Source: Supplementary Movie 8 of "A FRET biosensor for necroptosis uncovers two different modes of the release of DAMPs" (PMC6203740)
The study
The authors built a FRET biosensor, SMART, from a fragment of mouse MLKL placed between ECFP and YPet. It is meant to report activation of MLKL, the protein that carries out necroptosis (a regulated form of necrosis). They combine it with imaging of HMGB1, a nuclear protein that can act as a danger signal outside cells.

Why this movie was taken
To follow the sensor and HMGB1 together in a single cell. A mouse fibrosarcoma L929 cell expressing SMART and HMGB1-mCherry sits in a microwell coated with anti-mCherry antibody and is treated with TNF plus the caspase inhibitor zVAD to induce necroptosis. Top: FRET/CFP ratio in pseudocolour (no colour key shown). Middle: bright field merged with HMGB1-mCherry in the cell (magenta, epifluorescence). Bottom: TIRF image of HMGB1-mCherry captured on the well floor outside the cell (magenta). The printed clock runs from 70 to 150 min, taken to be time after stimulation; the methods give imaging intervals of 1.4 or 2 min. Scale bar 50 µm in the movie description, but 25 µm in the legend of the related figure.

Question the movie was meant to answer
How do the sensor ratio, HMGB1 inside the cell and HMGB1 captured outside it change over time, and how are these changes related in time?

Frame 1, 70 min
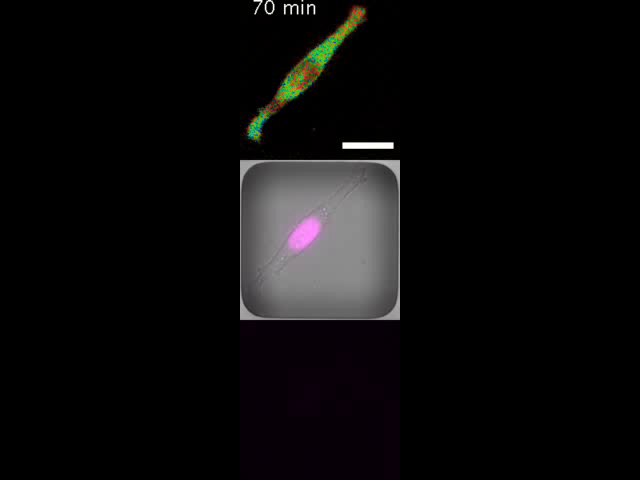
This L929 fibroblast is still intact 70 min into the death stimulus, holding its HMGB1 in the nucleus. From other work, TNF binding to TNFR1 engages RIPK1. Caspase-8 normally restrains the necroptotic branch, but zVAD blocks it, so RIPK1 and RIPK3 can assemble a necrosome. RIPK3 then phosphorylates MLKL, which oligomerises, moves to the plasma membrane and makes it leaky. SMART carries an MLKL fragment and should report this step as a change in FRET/CFP ratio. HMGB1 is a small protein that binds chromatin loosely, so it can escape once the nuclear and plasma membranes no longer retain it. Antibody on the well floor then catches what comes out, and TIRF detects only that thin layer, so the experiment can time release against MLKL activation in one cell.

At this point the cell is spread and spindle-shaped, with two long attached processes and no swelling or blebs. HMGB1-mCherry fills a smooth oval nucleus, and the well floor shows no detectable capture, so both barriers appear to hold. The SMART ratio is patchy; it differs over the nucleus and in one thin process, probably because sparse sensor there makes the ratio noisy. I take this as the baseline; upstream signalling may already be under way unseen.

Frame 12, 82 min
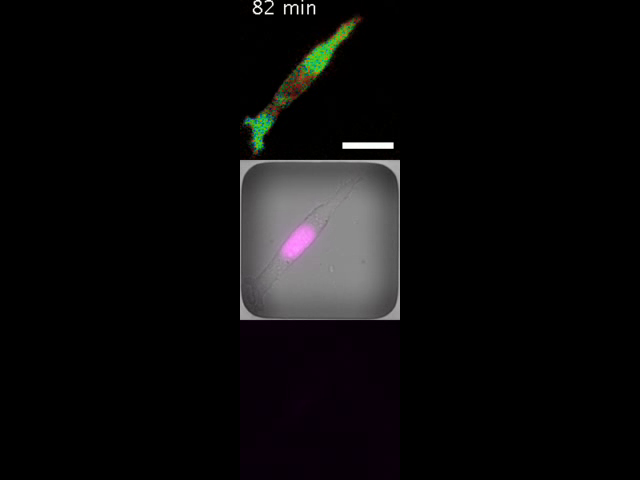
The cell is still alive and crawling 82 min into the stimulus, with no sign that necroptosis has reached its execution step. The end nearer the nucleus spreads within a few minutes from a blunt tip into a forked, fan-like protrusion, while the opposite process tapers and draws in, and the nucleus shifts toward the spreading end. This polarity probably reflects actin-driven protrusion at the front and actomyosin contraction at the rear, which need ATP, adhesion and an intact membrane.

SMART shows no sustained cell-wide shift, so MLKL activation is not detectable yet, though upstream RIPK1–RIPK3 assembly could be under way. The different ratio over the nucleus persists and travels with it, so it is a regional property rather than random noise alone, probably reflecting less sensor there. HMGB1-mCherry stays confined to the nucleus and the antibody-coated floor still captures none detectably, consistent with intact barriers.

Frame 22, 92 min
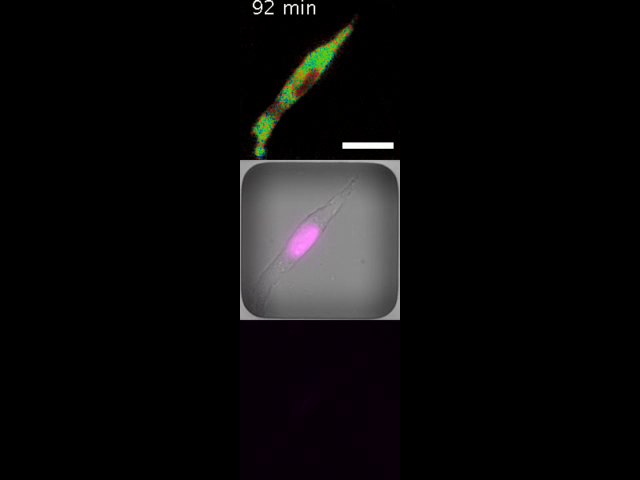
The cell is still remodelling its adhesions and cytoskeleton 92 min into the stimulus, so execution of necroptosis is not yet evident. The forked end gives up its side branch between about 84 and 88 min and consolidates into one bent process, with a small side bulge returning by 92 min. The nucleus meanwhile drifts back toward the opposite end. The polarity I described earlier was therefore transient: the cell is probing in place rather than migrating persistently, perhaps partly because the well wall confines it.

SMART shows at most a hint of change. Over the last two time points, the distinct low-signal patch over the nucleus narrows, and the ratio beside it shifts slightly. This could be early MLKL activation, but thicker sensor-bearing cytoplasm overlying part of the nucleus would look similar, and the rest of the cell shows no clear shift. HMGB1 stays nuclear and none is detectably captured outside, so any MLKL activation so far has not produced detectable release.

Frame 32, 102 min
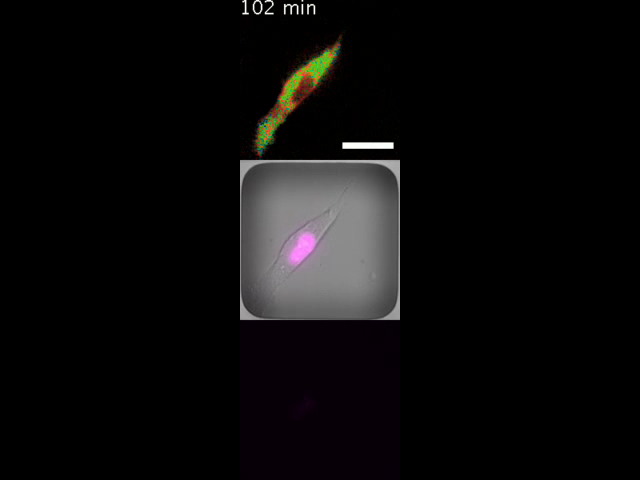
The cell is drawing in its body and its nucleus, and SMART may be starting to respond 102 min into the stimulus. The process farther from the nucleus thins to a thread, the cell shortens from about 82 to 69 µm since 92 min and the nucleus moves toward the opposite end. The sharply bounded nucleus meanwhile loses about a fifth of its projected area, mostly by narrowing until 98 min and then by shortening, and is slightly notched by 102 min. Rounding up or squeezing by the contracting cytoskeleton could do this, as could early nuclear shrinkage. Retraction alone still fits a living, contractile cell, and there is no ballooning.

SMART's ratio drifts slightly from about 98 min and then moves more clearly at 102 min, along the cell margin and neck. This could be the onset of MLKL activation, but rounding and changing thickness also alter ratio noise, and one clear time point cannot settle it. The narrowing over the nucleus that I noted earlier did not persist, so it was not a response.

HMGB1 remains nuclear. The very faint TIRF signal lies beneath the nucleus and follows it, so it is probably light from HMGB1 inside the cell rather than captured protein; release is not yet evident.

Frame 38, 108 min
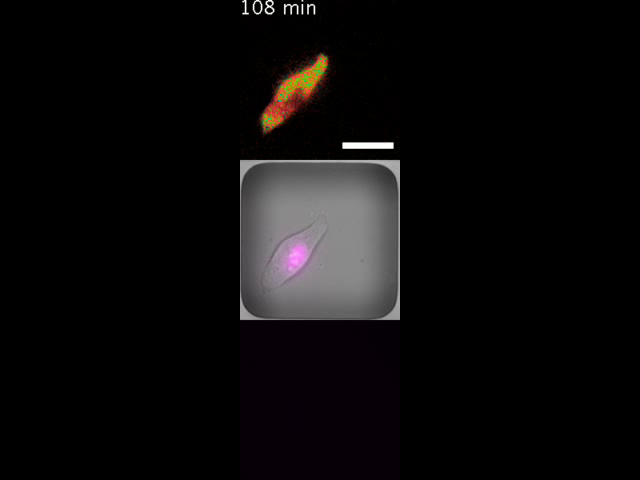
MLKL activation now looks under way: SMART's ratio moves in one direction at each successive time point from 102 to 108 min, spreading from the margin and neck through most of the cytoplasm. Without a key the movie does not name that direction, but necroptotic cells raise SMART's FRET/CFP ratio in other work (PMC6551708), and other L929 cells in this study shift the same way while still spread, so I read it as a rise. That also makes a pure effect of thickening less likely, though it may contribute. The region between the nucleus and the nearer end shifts most, perhaps because of geometry or locally different sensor levels.

The cell meanwhile loses its long thread and pulls in both ends, shortening from about 69 to 50 µm into a short spindle. Contraction with failing adhesion would explain this, but there is still no ballooning to indicate gross membrane failure.

The nuclear HMGB1 signal becomes smaller and mottled, and dimmer at 108 min. The faint TIRF glow beneath it also disappears between 104 and 108 min, which supports its intracellular origin and suggests the nucleus is lifting off the floor. Part of the dimming is therefore probably defocus, although nuclear shrinkage or HMGB1 leaving chromatin could add to it. No captured HMGB1 is detectable, so the sensor response precedes detectable release.

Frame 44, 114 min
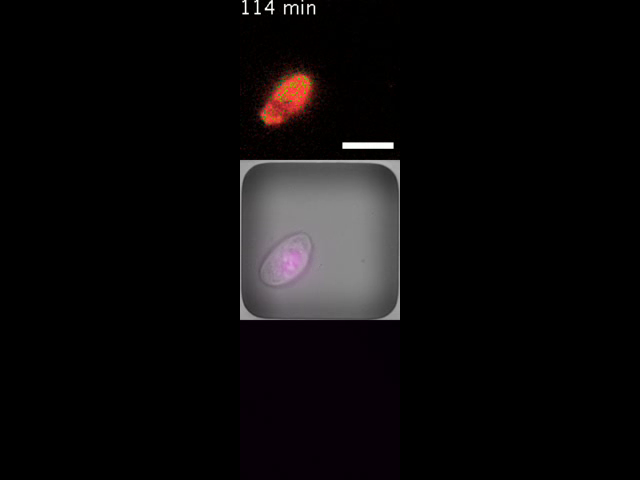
MLKL activation now appears to extend through nearly the whole cell: SMART's ratio keeps moving in the same direction at 110, 112 and 114 min, and the two ends, which lagged at 108 min, largely catch up. The earlier regional difference was therefore mostly one of timing or local signal, not a lasting compartment. Thickening as the cell rounds may still contribute.

The cell simultaneously pulls in its remaining neck and becomes a smooth oval by 114 min. It gets shorter and broader, which fits loss of adhesion and cortical tension, perhaps with early osmotic swelling; volume cannot be judged from this outline, and there is no large balloon or rupture.

Nuclear HMGB1-mCherry grows dimmer, more mottled and less sharply bounded. HMGB1 may be loosening from chromatin and leaking into the cytoplasm, but rounding could also lift the nucleus out of focus. The antibody-coated floor still shows no detectable capture, so the sensor response now precedes any detectable release by at least several minutes.

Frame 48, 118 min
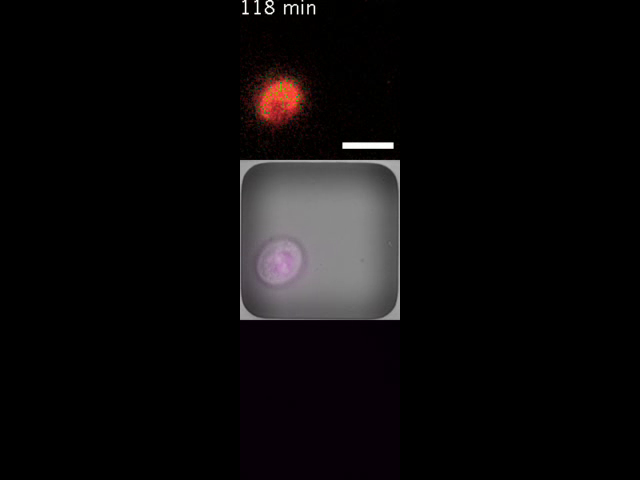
The dying cell gives up its remaining elongation and rounds almost to a sphere by 118 min, while MLKL activation appears sustained. SMART's ratio stays shifted through most of the cell but no longer moves clearly further, suggesting a plateau. The dimmer region toward one end probably holds less sensor rather than less active MLKL, perhaps because the nucleus or a swollen organelle displaces cytoplasm.

The cell's projected area shrinks as it rounds, so detachment and cortical tension explain the shape without requiring swelling. Osmotic swelling could be hidden in its height, but the outline stays smooth, with no balloon or rupture.

HMGB1-mCherry grows paler and more diffuse, leaving a weak central concentration within a haze across much of the cell. It may be escaping the nucleus into the cytoplasm, although a nucleus lifted out of focus would look similar. The antibody-coated floor still captures none detectably, so the plasma membrane may still retain HMGB1 more than ten minutes after SMART began its clear shift.

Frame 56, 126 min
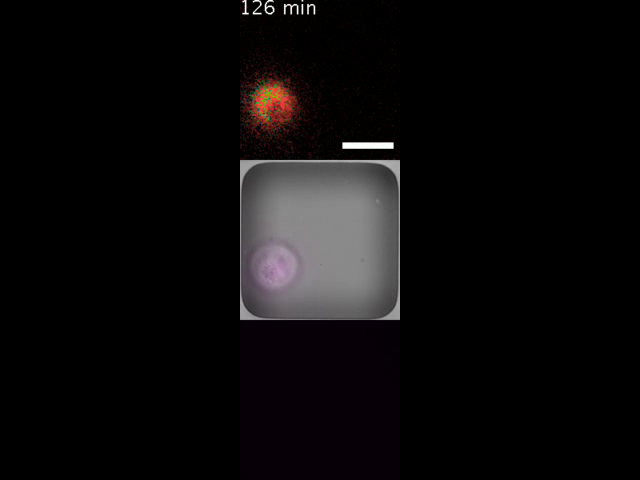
The cell is now rounded and loosely held, and MLKL activation appears sustained without detectable HMGB1 release. Between 118 and 126 min it loses its last slight elongation and drifts a short way toward the nearby well wall, as expected if few adhesions remain. Its projected area barely changes, so rapid swelling is not evident, although growth in height would be hidden.

SMART stays shifted through about 122 min, supporting the plateau. The ratio then grows grainier, and by 126 min one side moves partly back toward earlier values. This could be early sensor loss through a leaky membrane, but defocus or weaker signal would also make the ratio noisy; I would not read it as MLKL switching off.

HMGB1-mCherry remains a pale, mottled haze across the cell, with only a weak central concentration. This fits escape from the nucleus, though defocus is still possible. The antibody-coated floor captures none detectably, so the lag behind SMART's clear shift now approaches 20 min or more.

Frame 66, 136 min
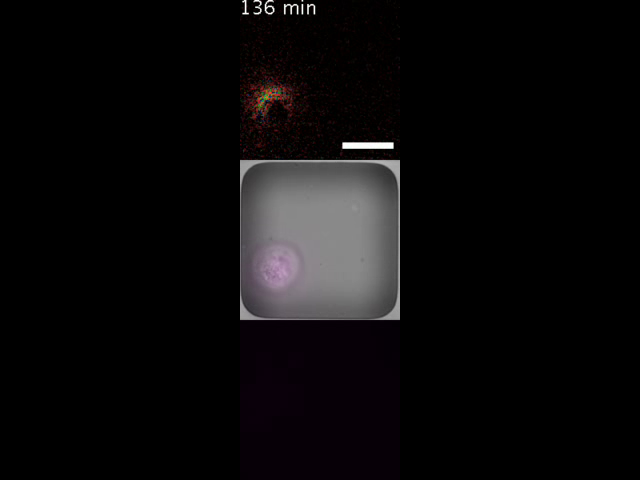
The plasma membrane is probably now failing, because the cell is losing its SMART sensor. SMART signal fades from 126 to 134 min, then drops sharply by 136 min to a thin crescent on one side. Bleaching should not accelerate like this, and defocus alone should also have weakened HMGB1-mCherry, which persists. In another TNF+zVAD-treated L929 cell of this study, the sensor dims as a membrane-impermeant dye enters, so leakage through MLKL-damaged membrane fits best. The cell's refractile rim has also faded by about a third since 122 min with no change in radius, as expected if cytosol is being lost or diluted. The ratio slides back toward earlier values as the signal goes; this probably reflects sensor loss rather than MLKL inactivation, as suggested for necroptotic macrophages (PMC9722793).

The sensor-poor hole deepens roughly where mottled HMGB1 is concentrated, so it is probably the nucleus. HMGB1 extends more widely than the hole, so I cannot separate a defocused nucleus from partial spread into cytoplasm. Chromatin or the nuclear envelope could still retain much of it while cytosolic sensor escapes.

The cell keeps its round outline. TIRF rises very faintly beside it at 136 min, above a background that had been flat for 20 min, while distant floor does not change. This may be the first trace of captured HMGB1, but one faint time point needs confirming.

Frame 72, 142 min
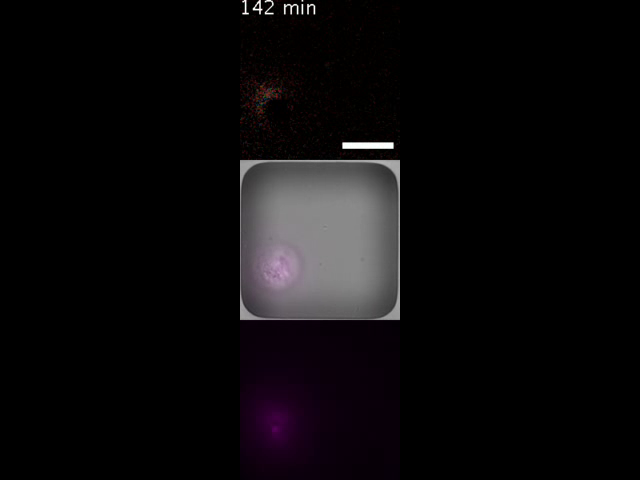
HMGB1 now clearly escapes the cell: HMGB1-mCherry on the antibody-coated floor rises about fourfold in brightness near the cell between 140 and 142 min. The faint signal I noted at 136 min did grow, a little brighter and wider at 138 and again at 140 min, while HMGB1 inside the cell stayed steady. A trickle of release therefore probably began as the sensor was lost, although stray light cannot be excluded at that level. The 142 min signal is strongest beneath the cell and fades outward past its edge, as expected if HMGB1 diffuses from the cell and antibody catches it nearby. The small bright focus could mark a local leak or cell contact. Light from a settling nucleus could contribute, so persistence and spread will be the test.

SMART's remaining crescent flickers and is weakest at 142 min, consistent with severe sensor loss. Clear release therefore follows SMART's shift by roughly 35–40 min and the sharp sensor loss by several minutes. Much HMGB1 remains mottled inside the cell, perhaps still held by chromatin or the nuclear envelope. The cell is still round, but its smooth rim is fading further while its granules stay sharp, which suggests that cytosol is being lost rather than that the cell has moved out of focus.

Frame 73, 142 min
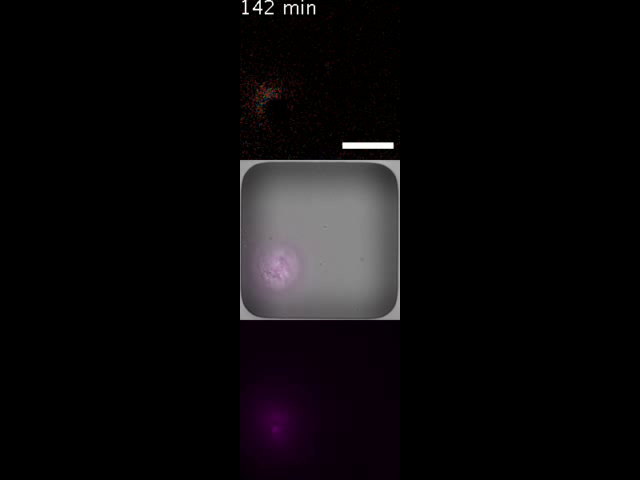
The system has not visibly changed: the clock still reads 142 min, and this is probably the same time point shown again. The cell keeps its round outline, mottled HMGB1-mCherry and thin remnant of SMART signal, and the HMGB1 signal on the antibody-coated floor has the same extent and small bright focus. The slight differences in texture over the cell are no larger than compression effects.

This view therefore cannot serve as a second observation of release. Whether HMGB1 is really accumulating on the antibody, rather than shining down from a settling nucleus, still depends on later time points. Captured protein should stay in place and spread outward beyond the cell as the HMGB1 inside declines, whereas light from the nucleus should stay beneath it and move with it.

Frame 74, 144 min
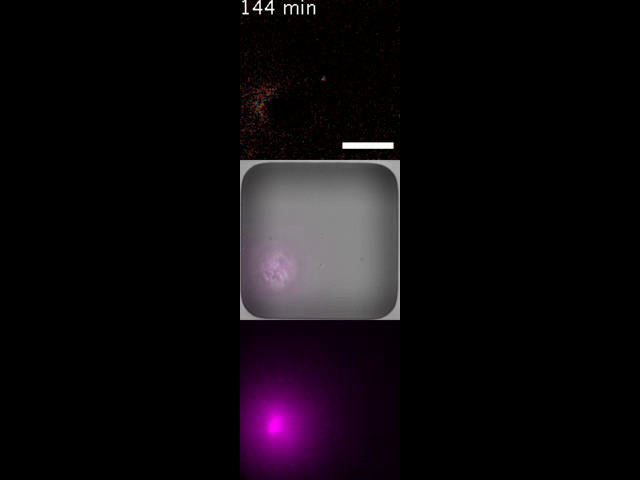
The dying cell is now discharging HMGB1 in a burst, and its outline gives way at the same time. In the one interval from 142 to 144 min, HMGB1-mCherry on the antibody-coated floor goes from weak to intense, peaking at the earlier small focus beneath the cell and grading smoothly out to well beyond its edge. That profile fits protein diffusing from the cell and being caught mostly close by. It weakens the settling-nucleus explanation, since the nucleus neither sharpens nor moves noticeably and an HMGB1 haze now surrounds the cell in epifluorescence. Light from the cell may still add to the central peak.

The smooth refractile rim that was still present at 140 min, and weaker at 142 min, is nearly gone, leaving a ragged granular body. The granules stay in focus, so this is probably plasma-membrane rupture with loss of cytosol rather than a focus change, although no membrane marker shows the breach directly.

HMGB1 inside becomes only slightly paler and stays mottled, so release is incomplete. The abrupt jump suggests that a retaining barrier gave way; loss of nuclear retention may contribute. SMART's remnant is sparse, lies mostly outside the former outline and is too weak to report MLKL state. The burst follows SMART's clear shift by about 40 min.

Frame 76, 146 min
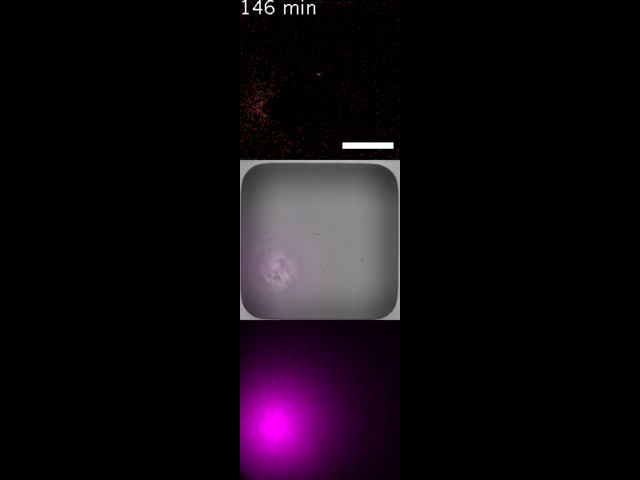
The cell keeps emptying its HMGB1, and the antibody-coated floor records a fast, continuing release. Between 144 and 146 min the captured HMGB1-mCherry footprint broadens in all directions and now reaches far beyond the cell, while HMGB1 inside visibly pales. This opposite change in the two pools is the test I set earlier, and it argues strongly against light from a settling nucleus as the main source. The HMGB1 haze around the cell in epifluorescence also thickens, as expected for protein that is already outside.

The footprint stays centred on the cell, probably because antibody catches HMGB1 close to its exit; sites there may be filling, letting later molecules travel farther. The small focus has merged into a broad, display-saturated centre, so a single local exit is no longer discernible and the peak cannot show whether release is slowing. The smooth outline does not return: what remains is an irregular cluster of granules where the round cell was, which fits a ruptured corpse that keeps its insoluble contents in place. SMART's sparse remnant now lies mainly between the corpse and the nearby well wall, fades further and says nothing about MLKL state.

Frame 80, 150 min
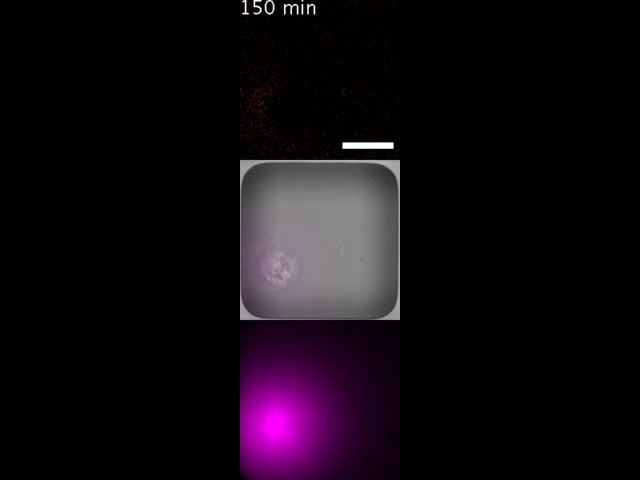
The cell's HMGB1 burst is now largely over. From 146 to 150 min the HMGB1-mCherry footprint on the antibody-coated floor brightens by only about 3% overall: its unsaturated flanks creep outward slightly, and the saturated core is slightly smaller. Most detectable release therefore fell within about 142–146 min. That matches the burst mode described for necroptotic L929 cells, which ends within 10 min, rather than the sustained mode that lasts more than 100 min (PMC6551708). The persistence of the footprint fits antibody-held protein, while the small loss at the core could be less light from the emptying cell, bleaching, or bound HMGB1 redistributing outward.

HMGB1 inside pales only a little more, so the releasable pool is probably near exhaustion, perhaps with a chromatin-bound remainder. The corpse stays in place as a ragged granular remnant without its former smooth rim. SMART's last trace dims toward background and no longer reports on MLKL.

In this cell, SMART began to shift at about 98–102 min, the sensor was lost sharply near 136 min as faint capture began, and HMGB1 left abruptly, with loss of the cell outline, about 40 min after the shift. That order suggests MLKL activation is not immediately sufficient for bulk release; a later barrier failure probably sets its timing.

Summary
TNF plus zVAD directs this L929 cell toward necroptosis. From other work, RIPK1 and RIPK3 activate MLKL, which damages the plasma membrane; SMART's FRET/CFP ratio rises as this happens (PMC6551708), and antibody on the well floor catches HMGB1 that leaves. The 80 µm well (PMC6551708) puts the scale bar at about 25 µm.

From 70 to about 96 min the cell stayed spread and motile, with HMGB1 in the nucleus and no sustained sensor shift. SMART's ratio drifted from about 98 min, shifted steeply from 102 to 110 min and levelled off at about 114–120 min, in the direction read as a rise. The cell meanwhile retracted and rounded, its nucleus shrank in outline, and its HMGB1 signal became pale and mottled, through redistribution or defocus. SMART signal faded from about 126 min and dropped sharply by 136 min, probably through a leaky membrane. A trace of TIRF signal appeared at 136 min and grew slightly to 140 min. Captured HMGB1 was clear at 142 min, rose steeply to 146 min and barely changed to 150 min, while HMGB1 inside paled. The cell's smooth rim faded gradually, then vanished by 144 min, leaving a granular remnant.

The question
SMART's rise comes first. Trace capture probably starts about 30 min after the steep part of that rise, with the sharp sensor loss, and bulk HMGB1 capture follows at about 35–40 min as a burst lasting about 4 min. HMGB1 inside pales as the captured pool grows, which supports real release. The short duration fits the burst mode described for these cells (PMC6551708). The 70, 102, 126, 142 and 150 min frames show this order, and the notes at 108, 114, 136, 144 and 146 min supply the onsets and burst.

The movie answers the order clearly for this cell, but the mechanism only partly. Rounding accompanies the ratio shift, no colour key is shown, the ratio is unreliable after about 124 min, the trace at 136–140 min is close to the display floor, and the TIRF centre saturates. One cell cannot show causation or typical timing.

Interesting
1. Most SMART is lost before the HMGB1 burst, although HMGB1-mCherry should be the smaller protein, and only a trace of HMGB1 is captured meanwhile. The burst coincides with loss of the cell outline. Small leaks may pass cytosolic sensor first, with rupture or loss of nuclear retention timing bulk HMGB1 release. Confidence is moderate. In related work, depleting the membrane-repair protein CHMP4B made all cells release in burst mode (PMC6551708). Test: compare free mCherry and nuclear-targeted mCherry alongside a membrane-impermeant dye.

2. The cell retracts and rounds as SMART shifts, well before sensor loss. Early MLKL action or ion flux might disturb adhesion and the cortex. Rounding might also distort the ratio, but other L929 cells in this study shift while still spread, and one given an RIPK3 inhibitor does not shift, so rounding is unlikely to be the whole cause. The overlap is clear; its cause is not. Test: image an MLKL-binding-dead sensor, calcium and adhesion markers, with and without MLKL or actomyosin inhibition.

3. HMGB1 becomes pale and mottled between about 108 and 120 min, more than 20 min before the burst, and some appears to remain at 150 min. The authors report that HMGB1 reaches the cytosol before the plasma membrane ruptures (PMC6551708), and here it spreads wider than the sensor-poor hole. But the nucleus also lifts off the floor at 104–108 min, so defocus is a strong alternative. Confidence is low. Test: confocal stacks with a DNA marker, FRAP, and HMGB1 DNA-binding mutants.

